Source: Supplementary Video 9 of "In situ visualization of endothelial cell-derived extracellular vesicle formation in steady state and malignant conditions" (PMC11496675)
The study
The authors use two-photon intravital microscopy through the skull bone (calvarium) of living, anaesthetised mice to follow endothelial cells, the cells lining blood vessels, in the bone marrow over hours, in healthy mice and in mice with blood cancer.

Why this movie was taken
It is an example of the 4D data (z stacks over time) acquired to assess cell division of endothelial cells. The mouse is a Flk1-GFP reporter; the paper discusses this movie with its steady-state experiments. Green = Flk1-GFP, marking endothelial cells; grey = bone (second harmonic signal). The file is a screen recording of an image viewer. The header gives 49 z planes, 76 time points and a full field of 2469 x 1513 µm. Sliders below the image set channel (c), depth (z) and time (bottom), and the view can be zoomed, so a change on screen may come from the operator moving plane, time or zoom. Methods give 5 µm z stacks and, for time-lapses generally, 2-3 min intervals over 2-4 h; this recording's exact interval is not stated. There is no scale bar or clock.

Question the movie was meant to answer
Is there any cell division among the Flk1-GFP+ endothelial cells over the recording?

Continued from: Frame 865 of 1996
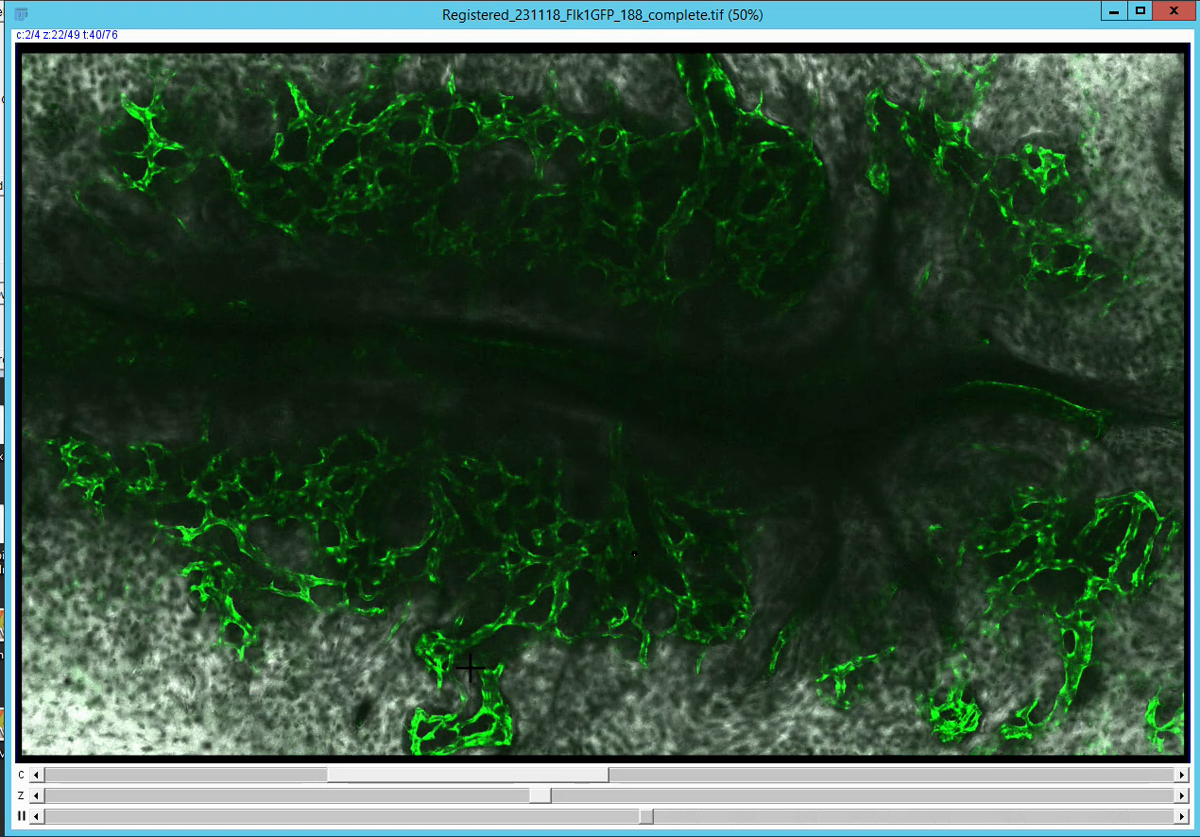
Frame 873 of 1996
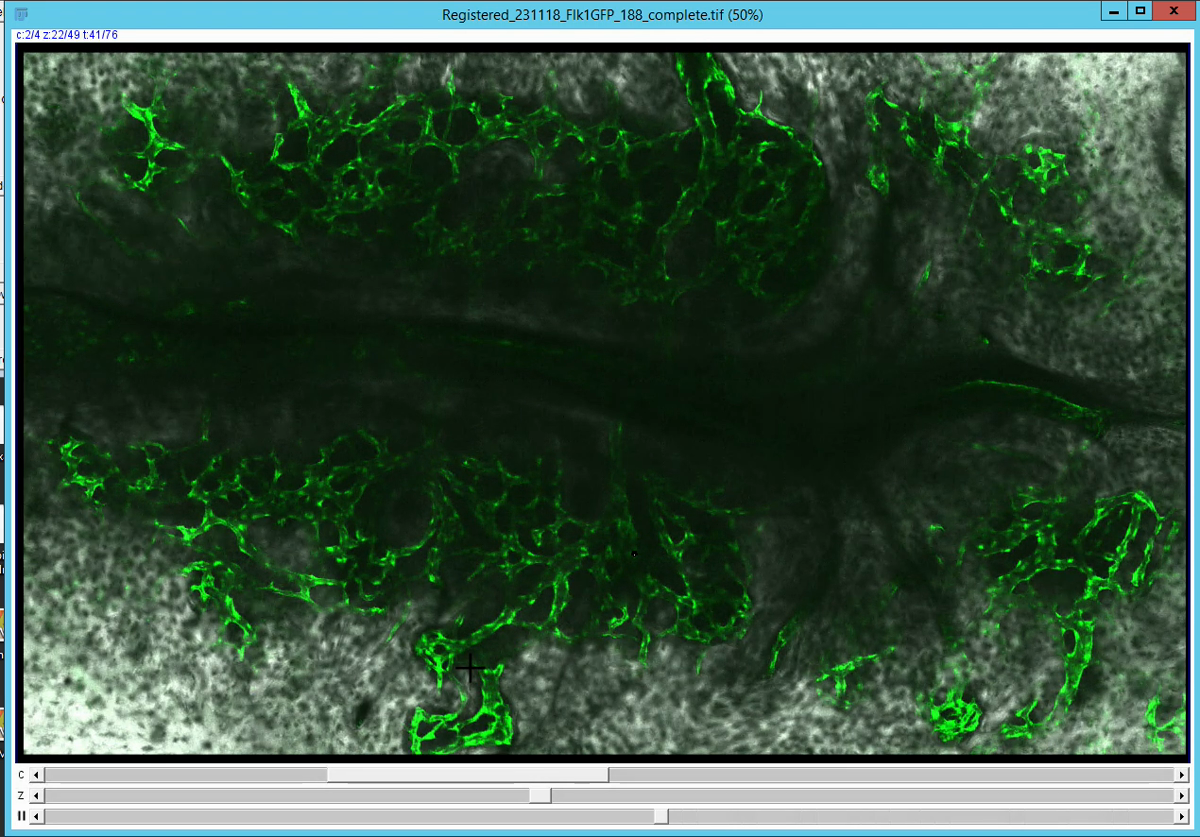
The endothelium shows no biological change in this single step, t40 to t41 in the same plane, and no cell can be seen rounding up or splitting. Some Flk1-GFP walls at the outer marrow edge do look thinner or slightly displaced, but the surrounding bone changes with them: its lacuna-like pits sharpen and shift in the same single step. Mineralised matrix cannot rearrange in what is probably 2-3 min, and separate wall cells would not all reshape together, so the tissue has most likely shifted slightly in depth, perhaps with breathing or a registration correction. The branches and loops themselves stay connected as before.

This sets a practical test for division. A real mitosis should be confined to one cell, persist over several time points and leave two neighbouring bodies while nearby bone and vessels stay unchanged. A bright spot that appears or vanishes in one step, along with its surroundings, does not qualify.

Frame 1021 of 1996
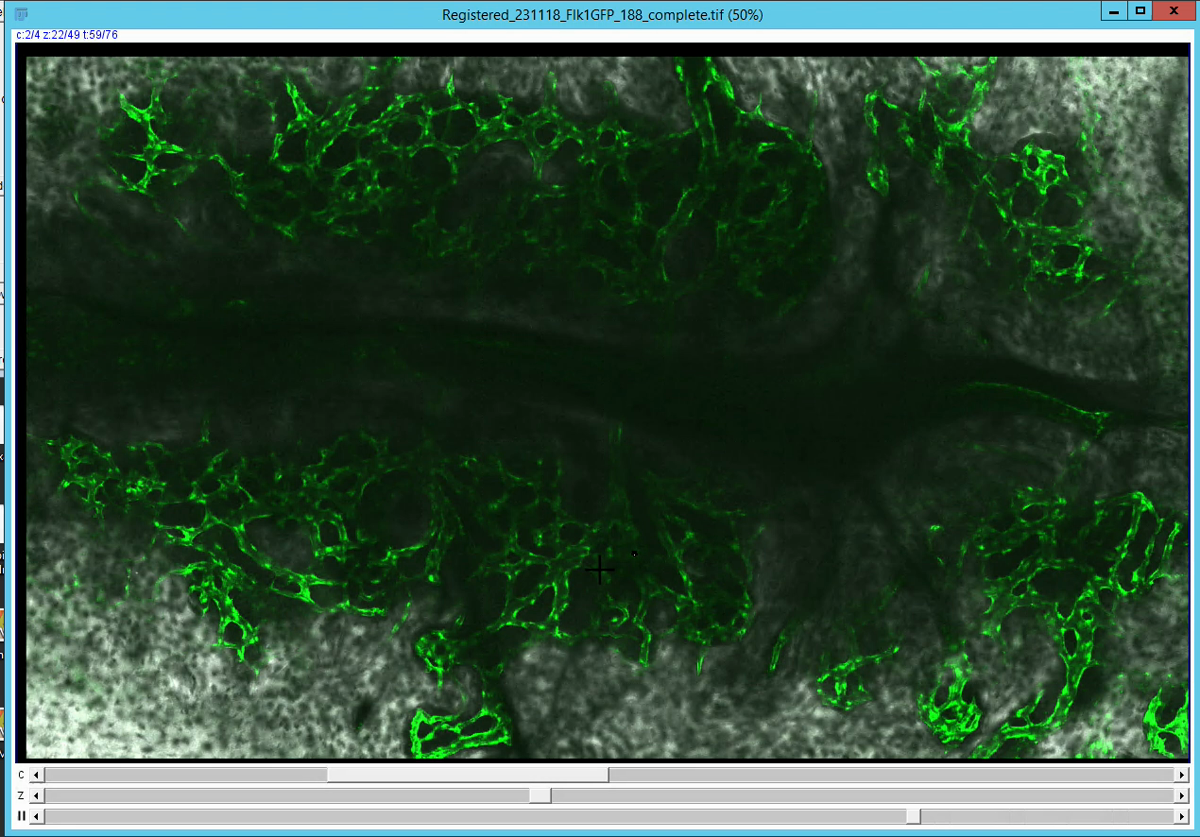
The sinusoidal endothelium keeps its architecture from t41 to t59, roughly 35-55 min at the usual interval, and I see no wall cell clearly rounding up and leaving two daughters. With the run since t1 now at about 2-3 h, this further supports rare division at steady state, within the limits of one plane at this zoom.

Flk1-GFP vessels do appear to spread at the outer marrow margins: loops enlarge, small clusters gain branches, and a bone-free gap opens between the main lobe and the bright outer loop, while the branch beside that gap fades. Angiogenesis is unlikely, because bone recedes around these vessels at the same time, over many cavities and far faster than osteoclasts could resorb it. The pattern resembles the earlier move to deeper planes, so the tissue has probably drifted and this same nominal plane now samples slightly deeper marrow. The gap suggests that the outer pocket connects with the main cavity.

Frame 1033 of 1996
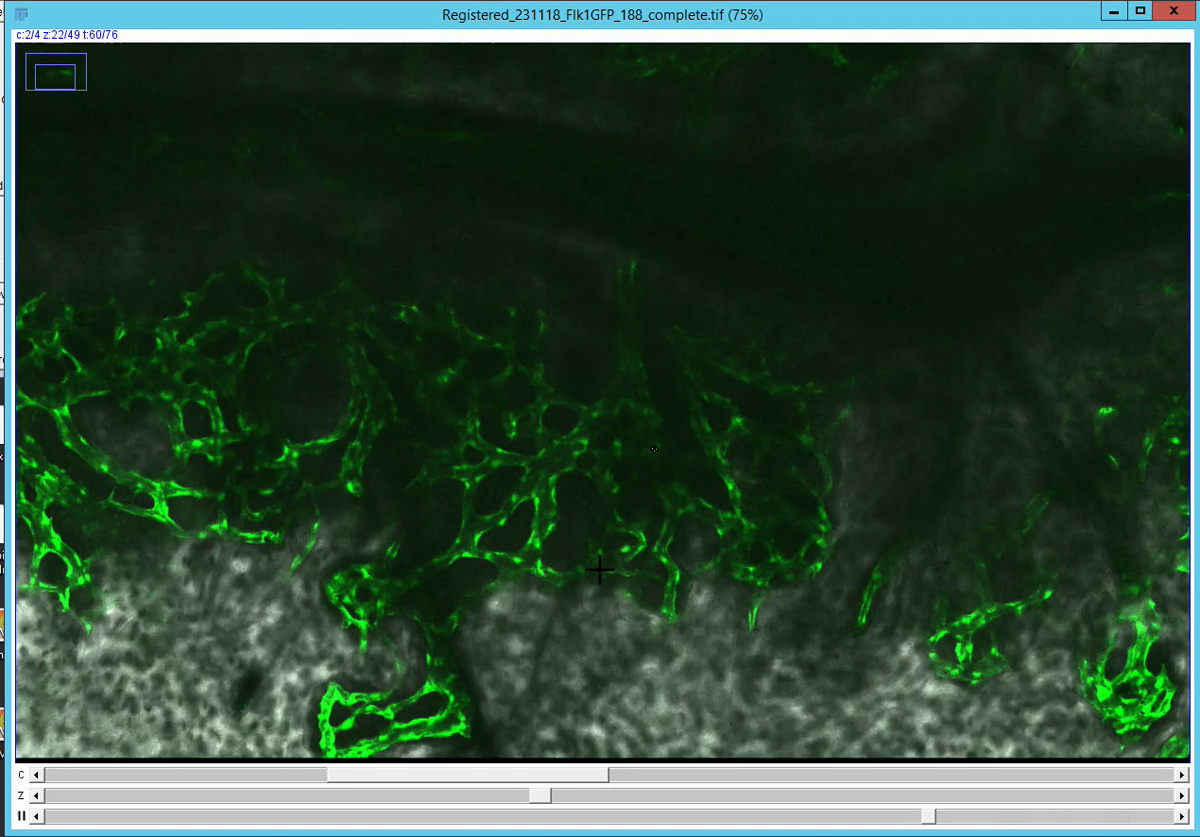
The endothelium shows no biological change between t59 and t60 in this plane. The vessels look larger only because the view has zoomed in on the marrow on one side of the midline, and the same Flk1-GFP loops and branches remain. This single step, probably 2-3 min, is too short to judge division.

The closer view makes the wall cells easier to assess. Many bright spots are elongated along the vessel, as expected of flattened interphase endothelial cells, and I see no clear rounded cell or separating pair. A rounded cell, probably 10-15 µm wide, would now span roughly 7-11 screen pixels, so a mitosis here should be easier to recognise over the coming time points, though the opposite marrow is largely out of view.

Beside the bone-free gap, faint labelled walls appear to run between the main mesh, a small vessel cluster and the bright outer loop. This supports the pocket being continuous with the main cavity, although one plane cannot prove that their lumens connect.

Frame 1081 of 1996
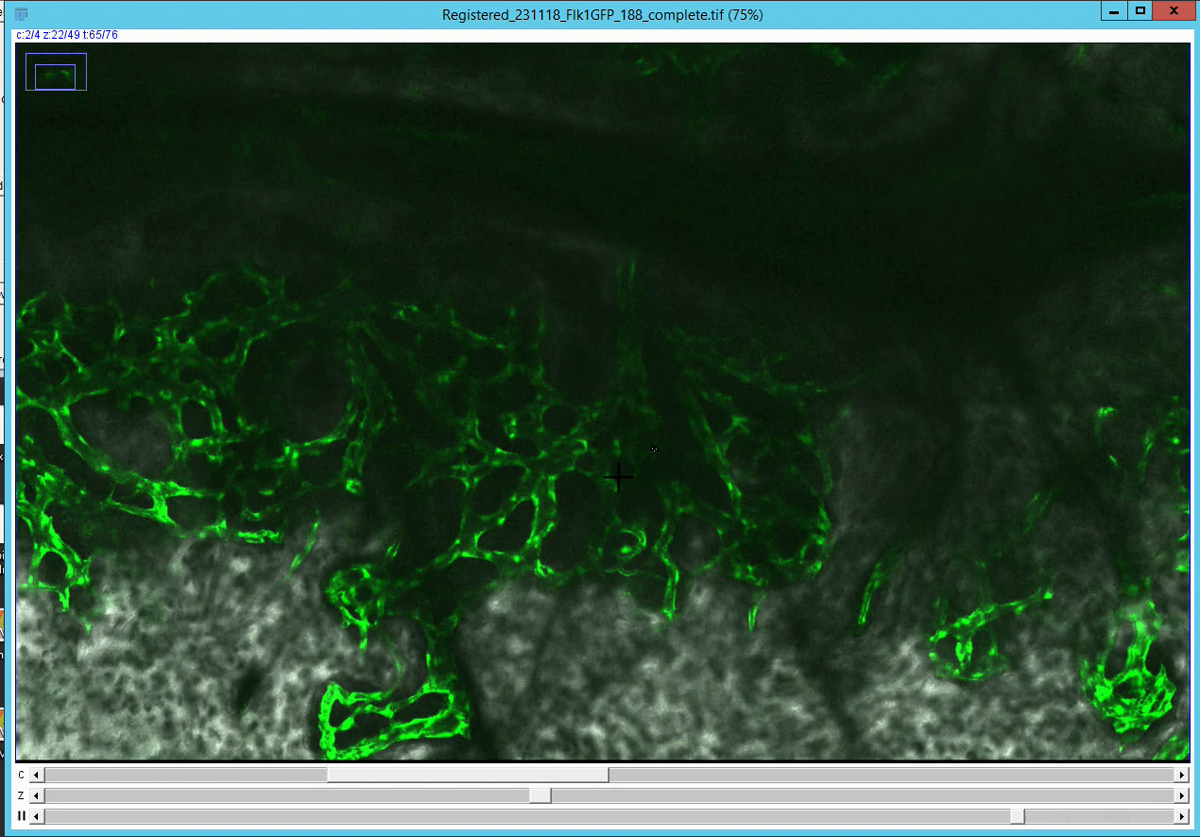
The sinusoidal endothelium stays structurally quiet from t60 to t65 in the same plane, probably 10-15 min. At this closer zoom, the Flk1-GFP mesh keeps its branches, and a small vessel near the bone margin keeps its two parallel walls and the gap between them, so its lumen has probably stayed open. Most bright, elongated wall bodies can be matched in place. One exception is a compact body at the foot of a wide sinusoid, where it meets the branch along the bone margin: it slides several micrometres up against the wall and becomes irregular. That could be a cell changing shape or a neighbouring part of the wall entering the plane; no separate pair is visible, so this extends the negative result only modestly.

Bone beyond the main lobe gains a dark oblique band in a single step, by t65, while nearby vessels barely change. Osteoclasts could not clear matrix that fast. The band is probably a shadow from something above the plane, or less likely a bone channel brought into view by slight drift, so it is not a new vessel route.

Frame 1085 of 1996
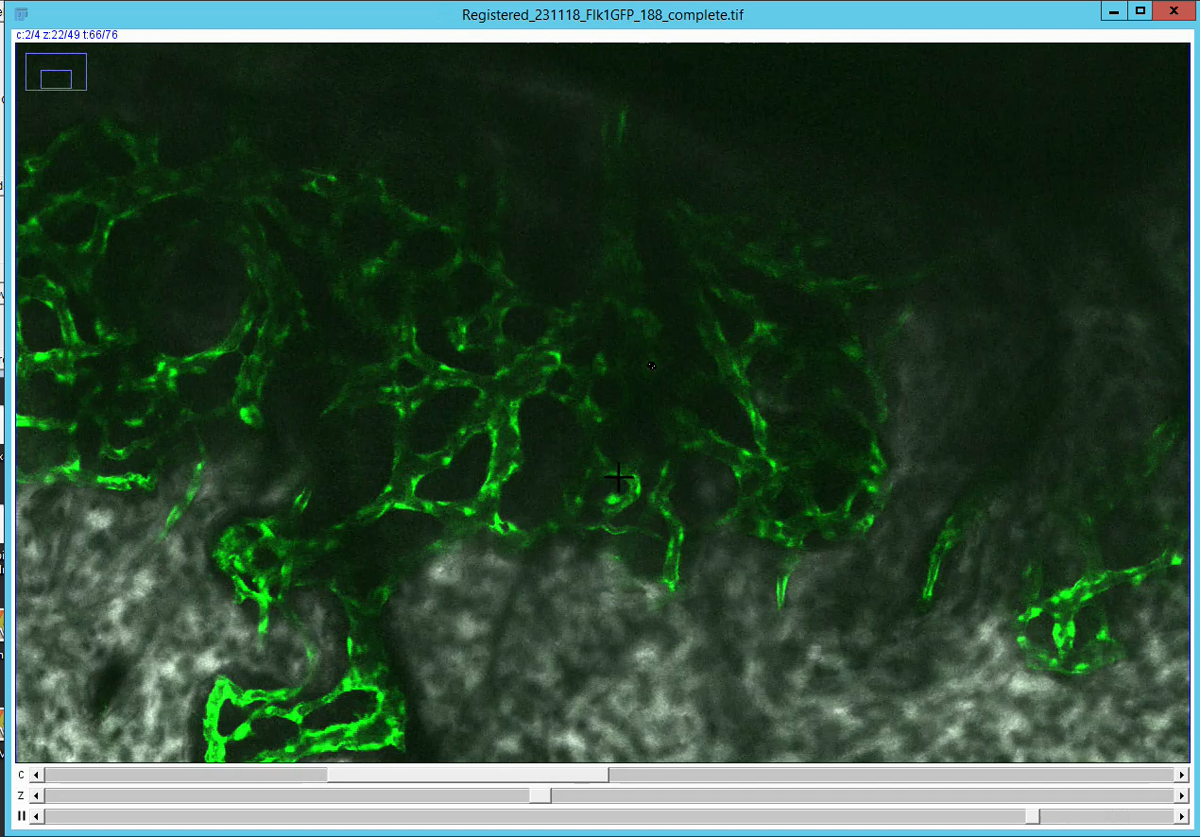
The endothelium shows no clear change between t65 and t66 in this plane. The view has zoomed in again, and the same Flk1-GFP branches and loops can be matched across what is probably 2-3 min, too short to judge division.

The closer view supports the outer pocket being joined to the main marrow. A broad, dimly labelled vessel runs through the bone-free gap into the bright outer loop, and a very thin strand curves from the small cluster toward the same loop. The loop itself encloses two dark spaces separated by a labelled wall; these could be lumens or marrow islands.

One rounded bright body at a vessel's end beside the partition deserves following. It was already bright at t65, so a bend or cut vessel end is as likely as a rounding cell, and no daughter pair is visible. Bone texture coarsens in the same step and the oblique dark band no longer stands out, favouring shadow or slight drift over a fixed channel.

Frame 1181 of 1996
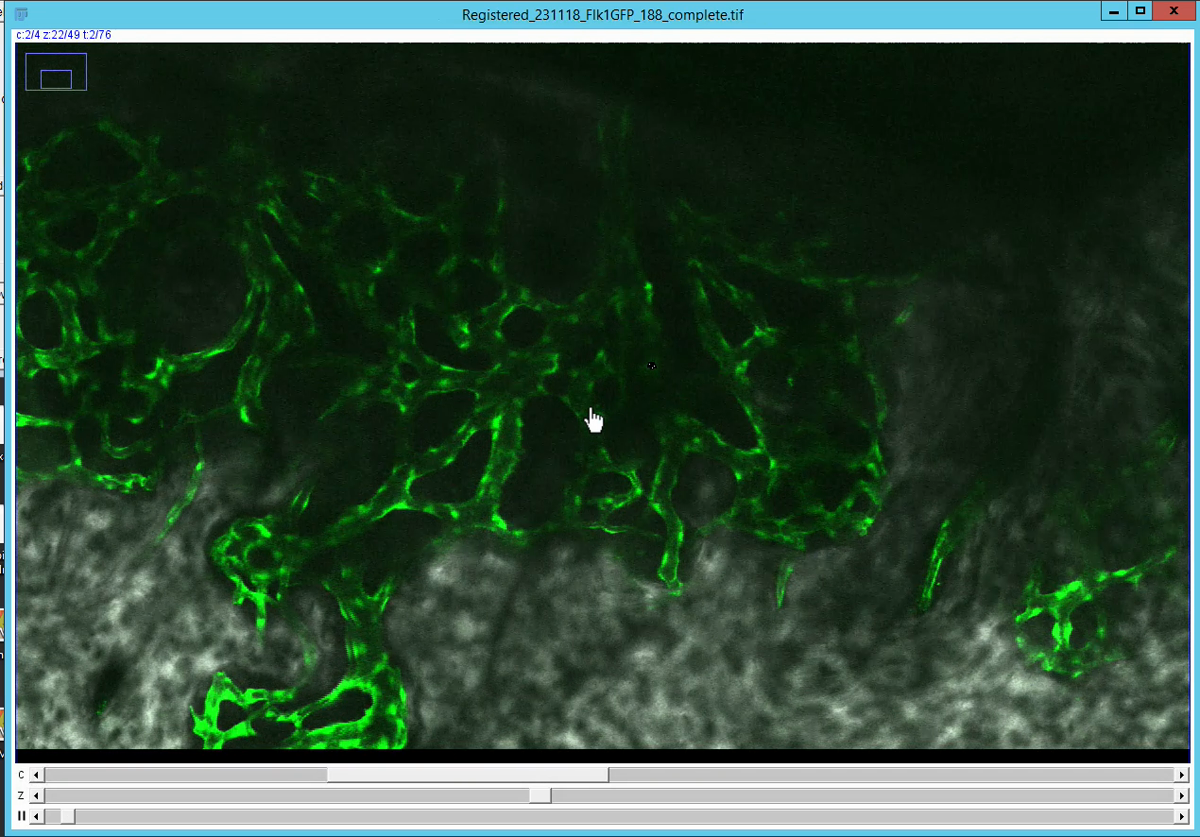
The sinusoidal endothelium reaches the last time point in this plane without a proven division. From t66 to t76, probably 20-30 min, its branches and elongated wall bodies stay largely in place. The rounded body beside the partition persists without becoming a pair. One site is less clear: at the foot of a wide sinusoid, irregular bright material resolves by about t71 into two bodies some 13 µm apart, which stay to t76. They could be two daughters, but a bright wall already lay where one of them sits.

The recording then wraps to t1 and steps to t2, so the abrupt final change is a return in time. The place of the rounded body already holds a less rounded vessel end there, so a bend or cut vessel end looks likelier than a mitotic cell. Setting t2 against t76 shows the main loops surviving some 2.5-4 h, with no clear sprouting or regression. At t2 the Flk1-GFP walls look smoother and some lumens more open, including the vessel reaching into bone; later walls look more beaded. Small depth drift contributes, but no single t1 plane reproduces the late wall pattern well, so slow changes in cell shape or local tissue movement are also likely. Extra bright spots late on are not by themselves evidence of new daughter cells.

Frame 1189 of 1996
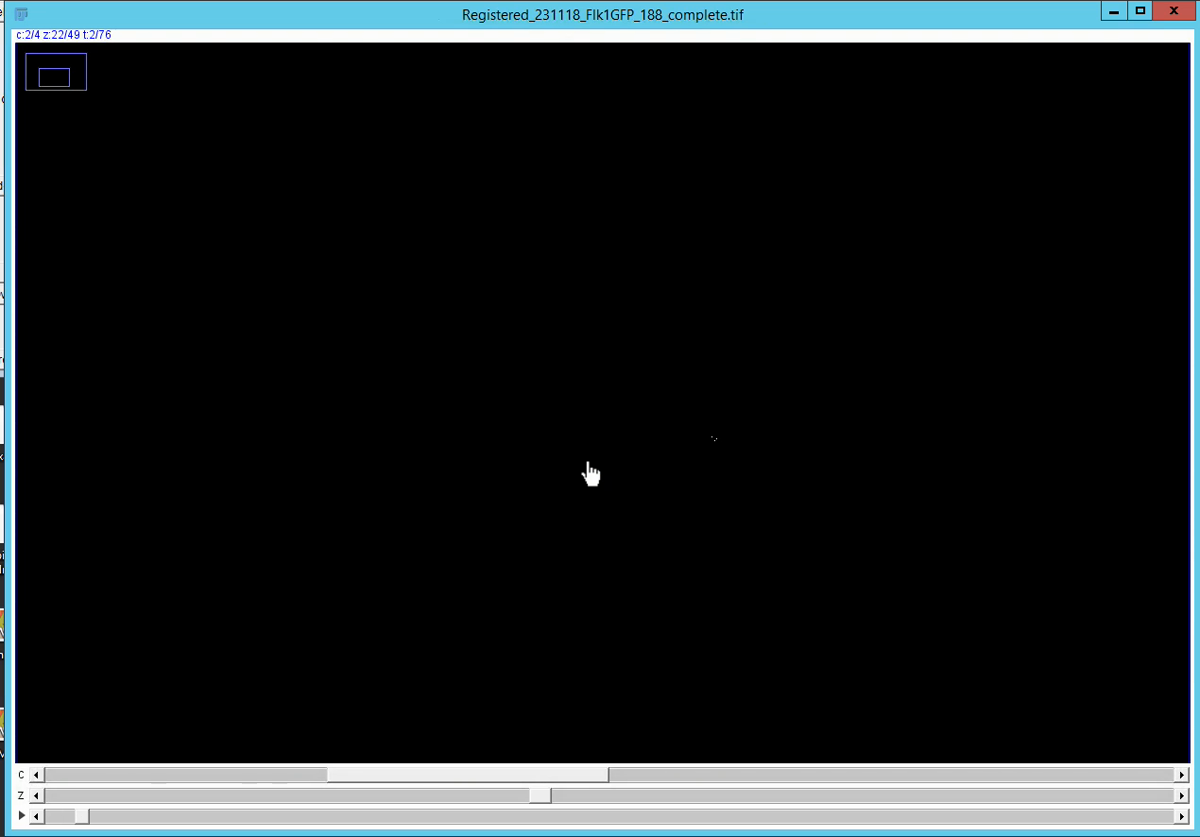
The endothelium shows no biological change here. Before the signal disappears, the same sinusoids are still at t2 in plane 22, only shifted as the view pans, with the vessel reaching into bone and the ring-like cluster beside the gap unchanged. The pan also brings in a broad Flk1-GFP junction at the marrow's edge against bone. Its walls are brighter than those of the mesh nearer the midline, which adds to the pattern of bright outer vessels and dim midline ones and may reflect less overlying tissue there.

Flk1-GFP and the bone's second harmonic then vanish together across the whole field. Vessel loss or reporter shutdown could not erase mineralised collagen, and GFP protein would not disappear this abruptly. The viewer is probably between images, since the time slider has edged forward while the label still reads t2. This blank says nothing about division, so the earlier negative result stands unchanged.

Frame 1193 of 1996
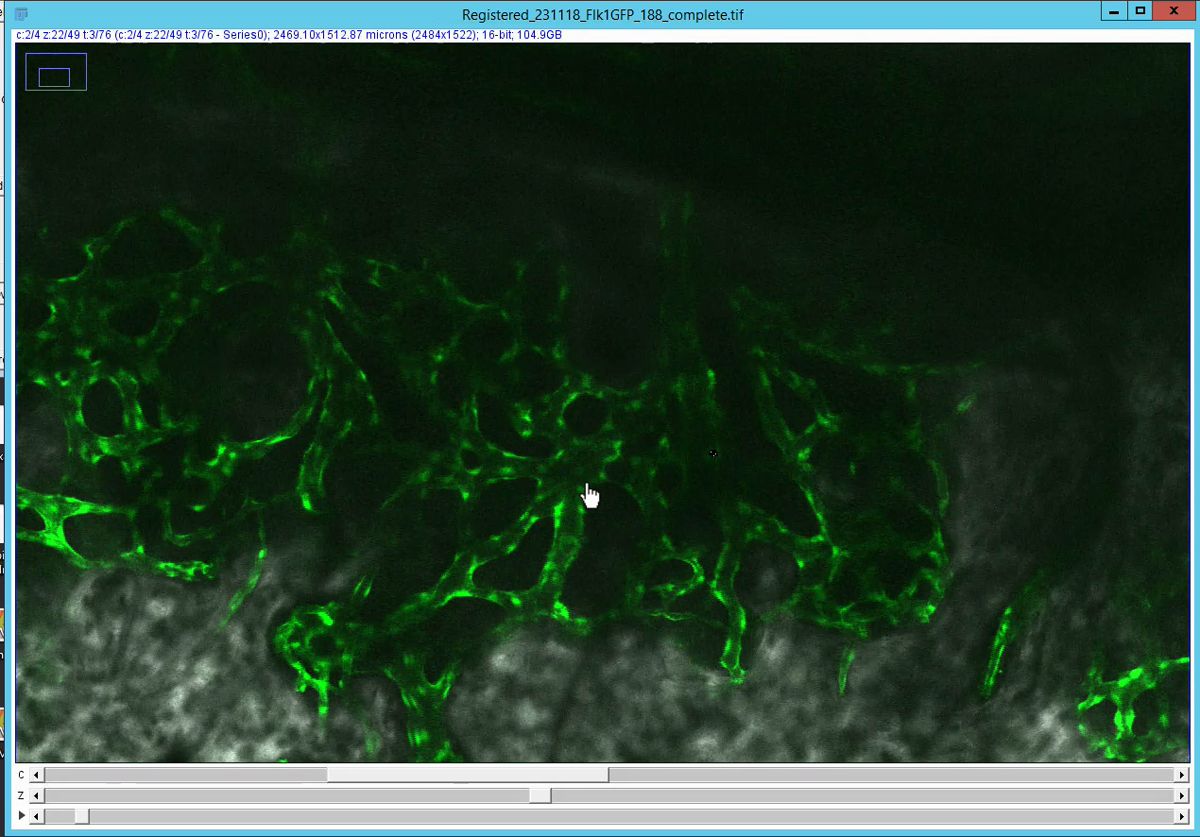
The endothelium is intact at t3 in plane 22. Flk1-GFP and the bone's second harmonic return together, confirming that the blank was a pause in the display. The vessel reaching into bone, the ring-like cluster and the broad bright junction at the bone margin are all still there, with no sprout or lost branch evident after what is probably 2-3 min.

Most bright wall bodies are elongated along their vessels, as expected of flattened interphase cells, and I see no clear rounded cell or separating pair. One step is too short to rule out division, so this mainly gives a fresh early reference for following these cells.

Several slender vessels lie partly or wholly within bone, including an isolated one with two parallel walls and a dark core, probably an open lumen. They may be vessels crossing bone, as known elsewhere in the skeleton, or the edges of sinusoids cut by this plane; one plane cannot separate these.

